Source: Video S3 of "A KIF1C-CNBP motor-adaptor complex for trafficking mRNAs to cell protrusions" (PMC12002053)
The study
The authors ask how certain mRNAs reach the peripheral protrusions of cultured mammalian cells, testing the kinesin KIF1C and the RNA-binding protein CNBP.

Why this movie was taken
It is one of a set following single mRNAs in live NIH/3T3 mouse fibroblasts treated with a control siRNA or with siRNA against KIF1C or CNBP; the file does not say which treatment this cell had. The cells make a doxycycline-induced reporter mRNA with the NET1 5' UTR, coding sequence and 3' UTR plus 24 MS2 hairpins, bound by Halo-tagged MS2 coat protein with a nuclear localization signal and labelled with a fluorescent Halo ligand. Left panel (green): Halo signal; cytoplasmic spots are individual mRNAs, and the bright nuclear signal is excess coat protein. Right panel: output of TrackMate for the same field, apparently circles on detected spots and accumulating tracks, probably coloured by total displacement (colour scale not shown). Spinning disk confocal, about 6.66 frames per second; printed clock 0 to 59.70 s. Scale bar 5 µm.

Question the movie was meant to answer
How do individual reporter mRNAs move in the cytoplasm over one minute in this cell, and what kinds of tracks do they make?

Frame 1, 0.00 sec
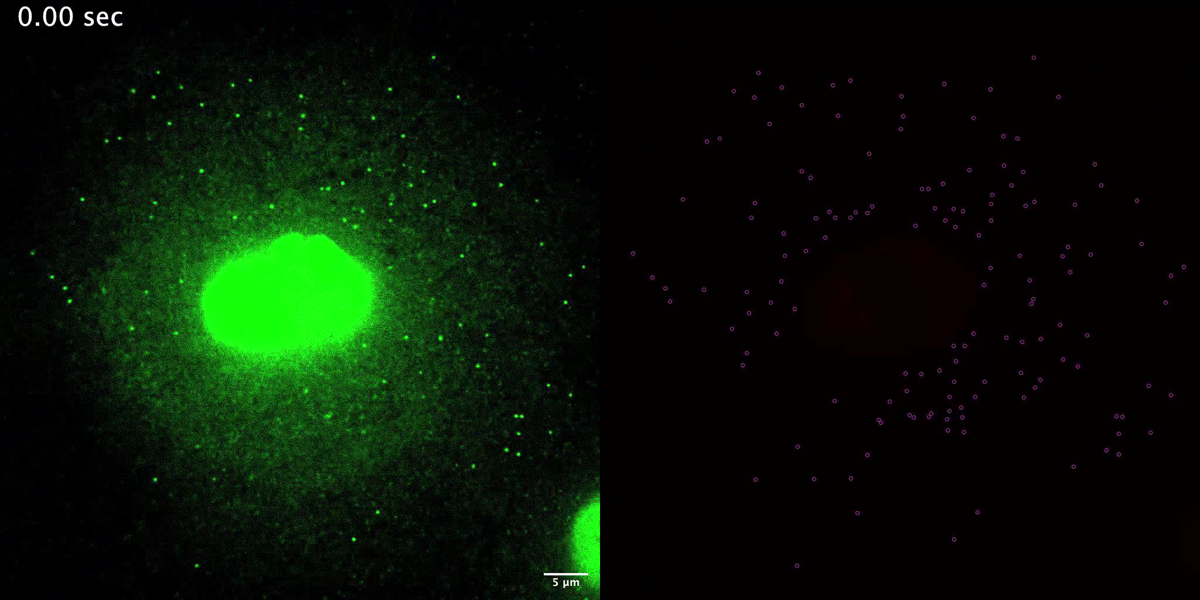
This fibroblast is making NET1 reporter mRNAs, each carrying 24 MS2 hairpins that recruit enough Halo-tagged coat protein for a single molecule to stand out as a spot. The nuclear localization signal draws unbound coat protein into the nucleus, which is saturated here, so transcription sites and nuclear mRNAs cannot be read. The leftover free protein probably accounts for much of the cytoplasmic haze.

NET1 mRNA is known from other work to accumulate in protrusions, with KIF1C, a plus-end-directed kinesin, carrying such mRNAs along microtubules. CNBP binds RNA, and the study asks whether it takes part in this transport. Motor-driven mRNAs should make straight, fast runs; unattached ones should diffuse, and tethered ones should jiggle in place.

At time zero, well over a hundred detections are scattered from the nuclear border to the outer cytoplasm. Most look like separate points, as expected for mRNAs travelling singly, and there is no dense peripheral cluster, although the cell edge is unmarked and one focal plane samples only part of the cell. Some circles near the nucleus mark very faint spots and may be false detections. A still frame cannot distinguish moving from anchored mRNAs, and no tracks have accumulated yet. The treatment is unknown, so this distribution cannot be assigned to normal or impaired transport.

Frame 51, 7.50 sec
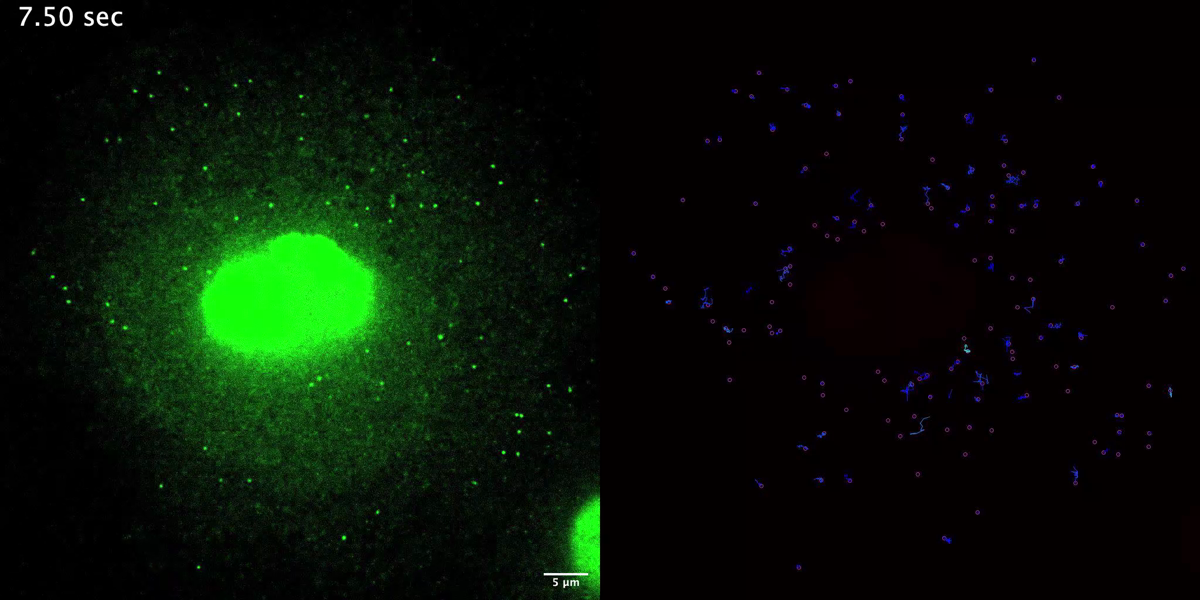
Most of these mRNAs spend the interval wandering locally or hardly moving. In the outer cytoplasm many keep almost the same position for 7.5 s, including the small group near the neighbouring cell. Free diffusion would have dispersed them, so they are probably tethered to cytoskeleton, membrane or a larger assembly, or are paused on microtubules.

One mRNA does make a directed movement. Above and to the right of the nucleus it leaves a neighbouring mRNA at about 5 s and moves nearly straight toward the nuclear border, covering 3 to 4 µm in just under 2 s before fading near the border. A pace of about 2 µm/s over a straight path is better explained by a motor than by diffusion. Nucleus-ward travel would fit dynein if microtubule minus ends lie near the nucleus, but neither motor nor polarity is visible. The software drew no track for it.

Closer to the nucleus, several mRNAs leave tangled tracks about 1 to 2 µm across that keep doubling back, as expected for hindered diffusion in crowded cytoplasm. Many detections there leave no trail, probably because mRNAs leave the focal plane or haze is picked up briefly. A bent track below the nucleus, about 2 µm long, follows a clear mRNA for only about 1 µm in the first second, so it is weak evidence for transport.

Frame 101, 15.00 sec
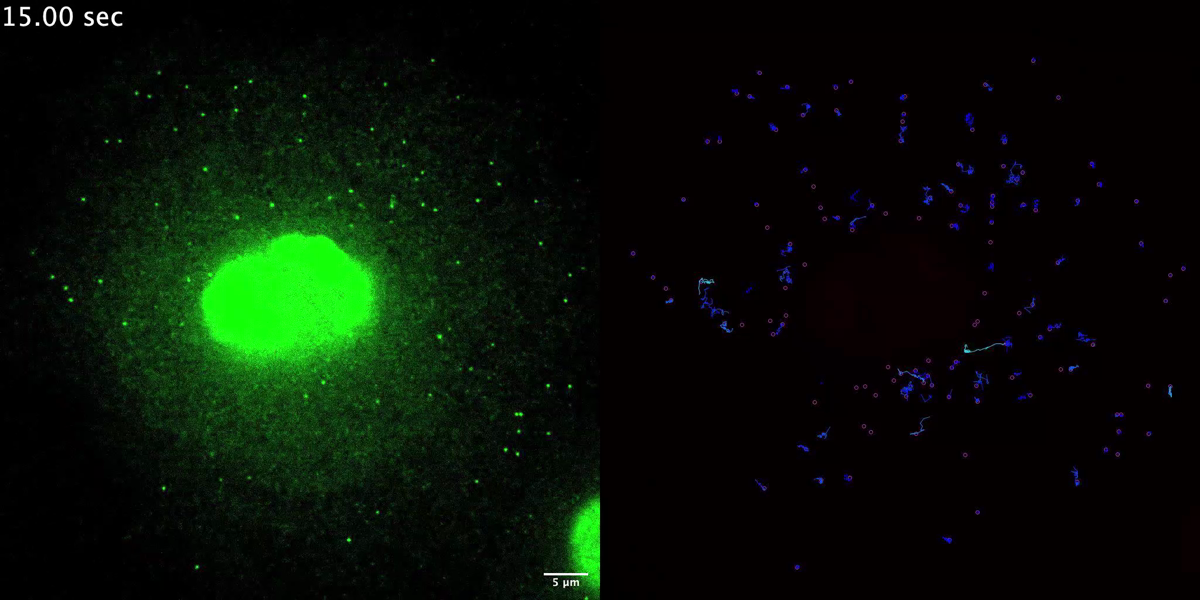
One mRNA now makes the clearest candidate for motor-driven transport so far. It stayed near the lower nuclear border until about 10.5 to 11 s, then moved outward along a nearly straight path, covering roughly 2 to 3 µm by 12.45 s and about 4 µm by 15 s. The same mRNA can be followed throughout, advancing in small steps at about 1 µm/s on average. That switch from confinement to directed movement suits engagement of a microtubule motor better than diffusion. Outward movement would fit a kinesin, but neither KIF1C nor microtubule polarity is visible. Over the last second it dims steadily, so it is probably leaving the focal plane.

Farther out to the right, a second mRNA breaks from a compact tangle, darts about 3 µm outward between roughly 13 and 14 s, and is back near its start by 14.7 s. Both legs exceed 2 µm/s, as expected if opposing motors or a brief loss of grip reverse a run; the drawn track records only part of it.

To the left of the nucleus, another mRNA moves about 2 µm in roughly 1 s near 9 s, then turns and resumes jiggling, so its cause is ambiguous. Most others wander locally, and the group near the neighbouring cell has barely moved in 15 s, strengthening the case for tethering.

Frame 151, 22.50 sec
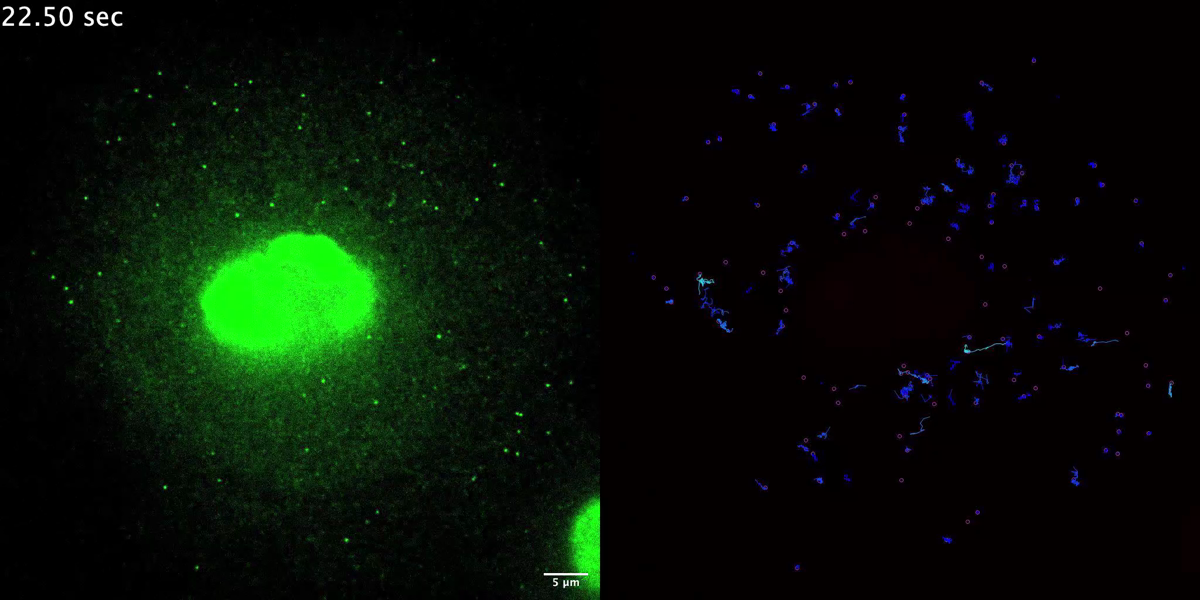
The mRNA to the right of the nucleus that earlier darted out and back now makes an outward run that lasts. It sat almost still from about 15 to 20 s, moved about 1.3 µm by 20.7 s, paused for roughly 1 s, then jumped about 2.4 µm in just under 1 s, reaching its new position at 22.50 s. The whole displacement is about 3.7 µm in 2.6 s, and the final leg reaches about 2.5 µm/s. In NIH/3T3 cells, NET1 3' UTR reporter mRNAs moving with KIF1C travelled at about 2.6 µm/s (PMC8594469), so the pace suits a fast kinesin, although the motor is not visible here. The mRNA is visible in nearly every frame of the run, blurring only during the fastest step, so this is one molecule and not a wrong link.

The earlier runner that left the lower nuclear border has faded, most likely out of the focal plane, so its later fate is unknown. To the left of the nucleus, the mRNA that made the bent excursion has returned to confined movement and its track fills in as a tangle. A new track of about 1.5 µm below the nucleus follows very faint signal and is too weak to classify.

Most mRNAs remain local, and the group near the neighbouring cell is still in place after 22.5 s, favouring lasting tethering over a brief pause.

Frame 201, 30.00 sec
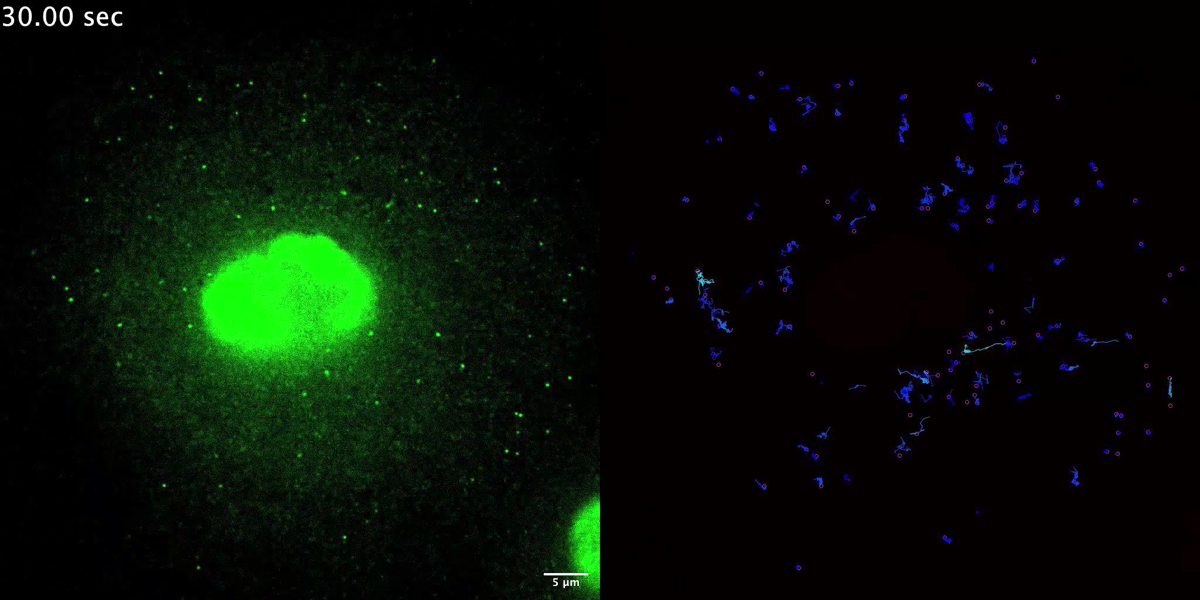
The mRNAs add one modest excursion in this interval; otherwise movement is local. Above and to the right of the nucleus, an mRNA leaves its tangle at about 22.5 s, moves roughly 2.5 µm outward in just over 2 s, then hooks back. A short motor-driven step would fit, but at about 1 µm/s with a reversal, fast diffusion is possible too.

The runner that moved outward on the right at 20 to 22.5 s now stays within about 0.5 µm of where it stopped. It is still in view, so the run really ended, as expected if a motor pauses or lets go and the mRNA is held at the new site.

In the outer cytoplasm to the right, one bright mRNA has crept along a nearly straight line since the start, about 2 µm in 30 s, while an mRNA roughly 2.5 µm away has stayed fixed, which excludes stage drift. This is far slower than processive motor transport and runs across the outward direction, so the mRNA is probably tethered to something that itself moves slowly.

Below the nucleus, a small track becomes a doubling-back tangle of about 1 to 2 µm, best explained by hindered diffusion. The group near the neighbouring cell and several mRNAs at the opposite margin keep their positions, extending the evidence for anchoring to 30 s. Without the treatment, this confinement cannot be credited to losing KIF1C or CNBP.

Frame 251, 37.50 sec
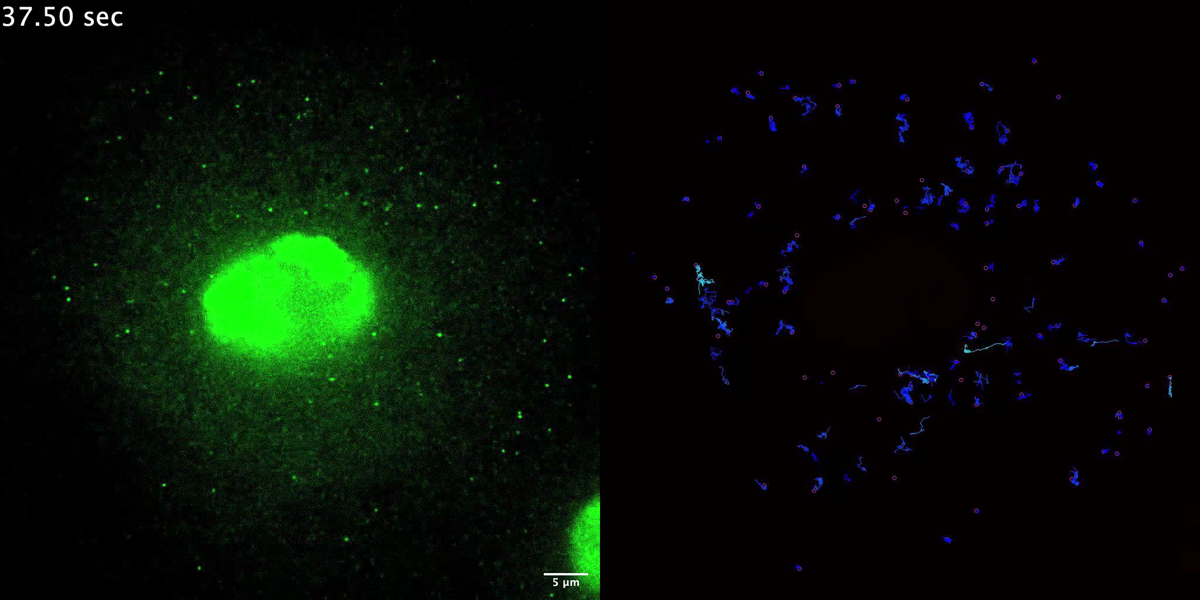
The runner on the right moves outward again, so its journey is stop-and-go. After about 9 s almost in place it shifts roughly 1.4 µm at 31.5 to 32.5 s, pauses for about 3 s, and shifts another 1.4 µm outward at about 36 to 37 s. Since 20 s it has advanced nearly 6 µm in separate steps. Repeated steps in one overall direction suit a motor that pauses or detaches and re-engages nearby better than free diffusion, which would also carry it back. The drawn tracks are broken between steps and hide this continuity.

To the left of and below the nucleus, an mRNA moves about 2 to 2.5 µm between roughly 30 and 32.5 s, then jiggles and fades. Its pace of about 1 µm/s would allow a brief motor-driven step, but the path runs more around the nucleus than outward, so fast diffusion is just as plausible.

The bent tangle farther out on that side becomes denser without spreading much, and a new tangle of about 1 to 2 µm forms well below the nucleus. Such repeated doubling back fits hindered diffusion or loose confinement better than transport. The group near the neighbouring cell persists, with only small shifts, keeping tethering the likeliest explanation there.

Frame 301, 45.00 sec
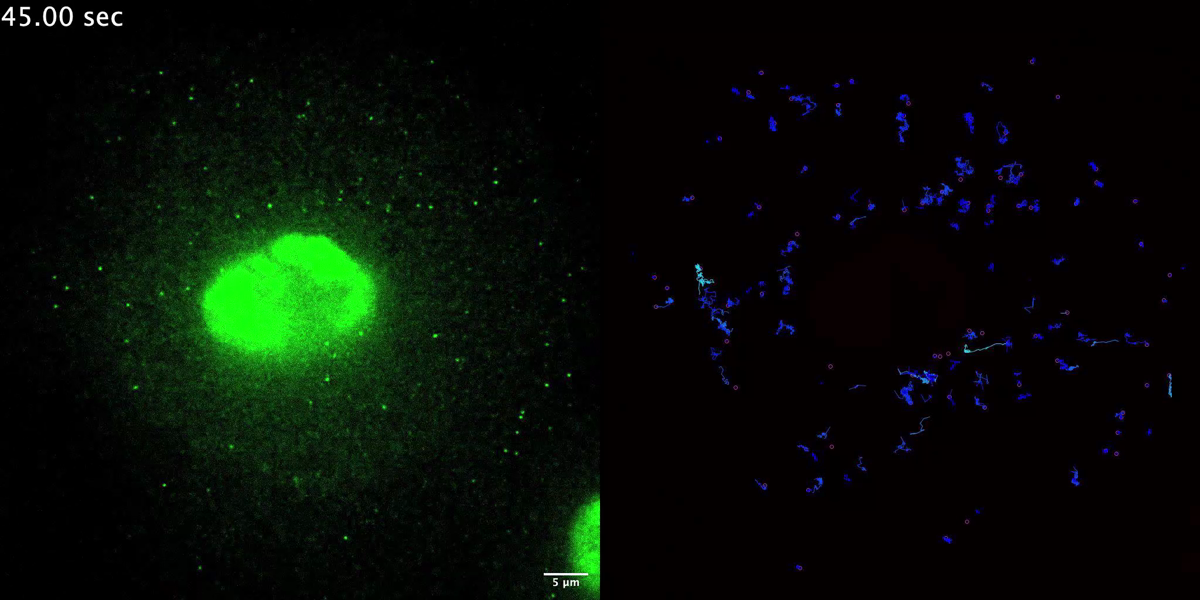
The mRNAs stay local through nearly all of this interval, with only small steps. The stop-and-go runner on the right holds its newest position to within about 0.3 µm from 38 s to 45 s, so it is again paused or anchored.

At the far left margin, an mRNA that had kept its place for most of the movie shifts about 1.5 µm between roughly 42 and 43.5 s, away from the nucleus, and then stays put. Its two neighbours do not move. A hop between two holding sites, whether by a short motor step or by release and recapture, would look like this, so apparent tethering here is reversible.

To the left of the nucleus, one of two mRNAs about 3 µm apart fades at about 42.5 s while the other stays bright. A spot returns less than 2 µm from the lost position at about 44.4 s, probably the same mRNA passing through the focal plane. Such turnover makes tracks short and run lengths hard to judge.

Above and to the right of the nucleus, a row of mRNAs barely shifts. The group near the neighbouring cell also remains, with only small rearrangements, which favours loose tethering over rigid attachment. Faint detections at the lower nuclear border leave no clear trails and could be mRNAs or haze.

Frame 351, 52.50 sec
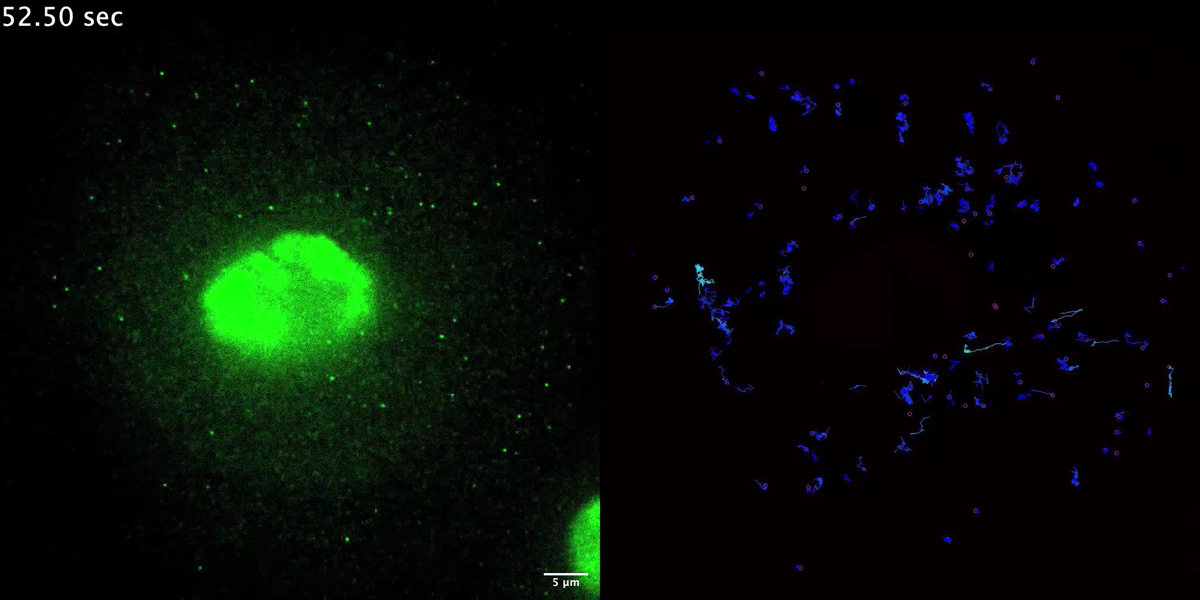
Two mRNAs to the right of the nucleus now move along straight paths. The first, slightly below the middle of the nucleus, came into view just before 45 s and travels about 2.5 µm outward until 46.2 s. It then reverses and goes nearly 4 µm back toward the nucleus between 46.5 and 50.7 s, at about 0.9 µm/s, before pausing. The two strands of its track are therefore one molecule going out and then farther in. Such a reversal suits opposing motors on one cargo, or a switch between microtubules of different polarity, and is hard to get from diffusion.

The second, farther below, moves outward in a nearly straight line from about 46.5 to 51 s, covering almost 4 µm at roughly 0.9 µm/s, and then holds still at its outer end. The drawn track captures only the later half. Ending a run with immediate arrest fits delivery to a holding site or a stalled motor.

To the left of and below the nucleus, another mRNA makes a bent excursion of about 1.5 to 2 µm and fades by about 49 s, so diffusion suffices.

Two bright mRNAs just below the nucleus hardly move for 7.5 s, so apparent anchoring is not confined to the outer cytoplasm.

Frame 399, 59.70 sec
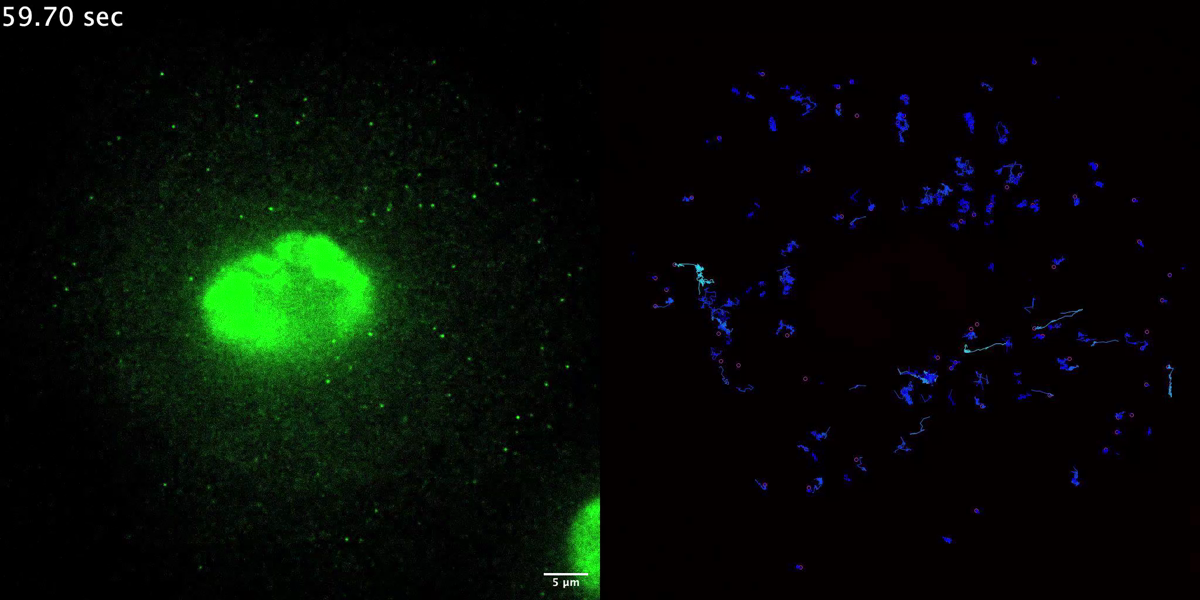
The movie closes with its longest runs, and they go in opposite directions. Above the nucleus, an mRNA appears at 55.5 s and races outward along a gently curved path, covering about 9 µm by 59 s with a half-second pause midway, then stops abruptly in the outer cytoplasm. It averages about 2.7 µm/s, close to the 2.6 µm/s reported for NET1 reporter mRNAs moving with KIF1C (PMC8594469), so a fast kinesin is likely, though no motor is labelled. Farther to the upper left, a dim mRNA leaves a stationary neighbour at about 57 s and moves inward, nearly 6 µm in 2.6 s, as dynein or an oppositely oriented microtubule could produce. Neither run received a drawn track.

To the left of the nucleus, an mRNA confined since about 10 s runs about 2.5 µm outward between 54.7 and 56 s, roughly 2 µm/s, then stays at its new position. That switch from confinement to movement and back suits brief motor engagement. To the right, the mRNA that had reversed goes another 2 µm toward the nucleus by about 55 s and stops.

Elsewhere mRNAs stay in place or wander locally, including those just below the nucleus and near the neighbouring cell; the slow creeper has moved about 3 µm in the minute. Confinement dominates, with runs lasting seconds; without the treatment, KIF1C or CNBP dependence cannot be judged.

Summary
In this fibroblast, single NET1 reporter mRNAs appear as spots because each recruits many Halo-tagged coat proteins. An mRNA's movement depends on what holds it: crowded cytoplasm lets it diffuse locally, tethering keeps it in place, and a motor would pull it along a microtubule. From 0 s the mRNAs are scattered from the nuclear border outward. Throughout the minute most jiggle in place or make tangles of about 1 to 2 µm; clear mRNAs followed for 20 s or more typically stray only about 0.4 µm in 18 s. A few make straight, fast runs: inward above right at about 5 to 7 s, outward from the lower nuclear border at 11 to 15 s, outward in steps on the right from 20 to 37 s, out and then back on the right at 44 to 51 s, outward below that at 46.5 to 51 s, outward on the left at about 55 s, and finally about 9 µm outward and nearly 6 µm inward above the nucleus after 55 s. They reach about 1 to 3 µm/s and begin or end with pauses, so brief motor engagement is probable.

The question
The movie answers this fairly well for types of movement, less well for their frequency. Most mRNAs make compact tracks or stay almost still; rare ones cover 2 to 9 µm in seconds, mostly outward but sometimes toward the nucleus, with pauses and reversals; a few bent paths fit either diffusion or transport. The 15 s frame shows the first long outward track, 22.5 and 37.5 s the stop-and-go runner, 52.5 s the reversal, and 59.70 s the left-hand run. The two longest runs were left without drawn tracks, so the tracks understate transport; focal loss and bleaching also prevent a reliable count. Among companion cells, also of unstated treatment, one shows mRNA clusters in protrusions and runs up to about 10 µm in 3 s, the other straight stretches of only about 3 µm. Since long Net1 reporter runs need KIF1C in other work (PMC8594469), the 9 µm run suggests that fast transport is not abolished here, but one cell cannot reveal the role of KIF1C or CNBP.

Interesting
1. Four of the eight clearest runs lie in one sector, to the right of and slightly below the nucleus. Microtubules there may be denser, flatter in the focal plane or more stable. Confidence is low, with so few runs. Imaging labelled tubulin with the mRNAs, then applying nocodazole, would test it.

2. Several mRNAs above and to the right of the nucleus form short rows and barely shift (15 to 45 s). They could be held along a shared filament or membrane. I am moderately sure of the alignment, but not of its cause; one shifting mRNA detected repeatedly could mimic part of a row. Co-imaging microtubules, actin and ER would help.

3. Small groups near the neighbouring cell stay together for a minute, while one mRNA nearby creeps steadily about 3 µm and the mRNA beside it stays fixed. Translation on membrane or a shared anchor could hold the groups, and a slowly moving filament or membrane could carry the creeper. I am sure of both behaviours and unsure of the mechanisms. Puromycin, a nascent-peptide reporter and cytoskeletal drugs would separate these possibilities.

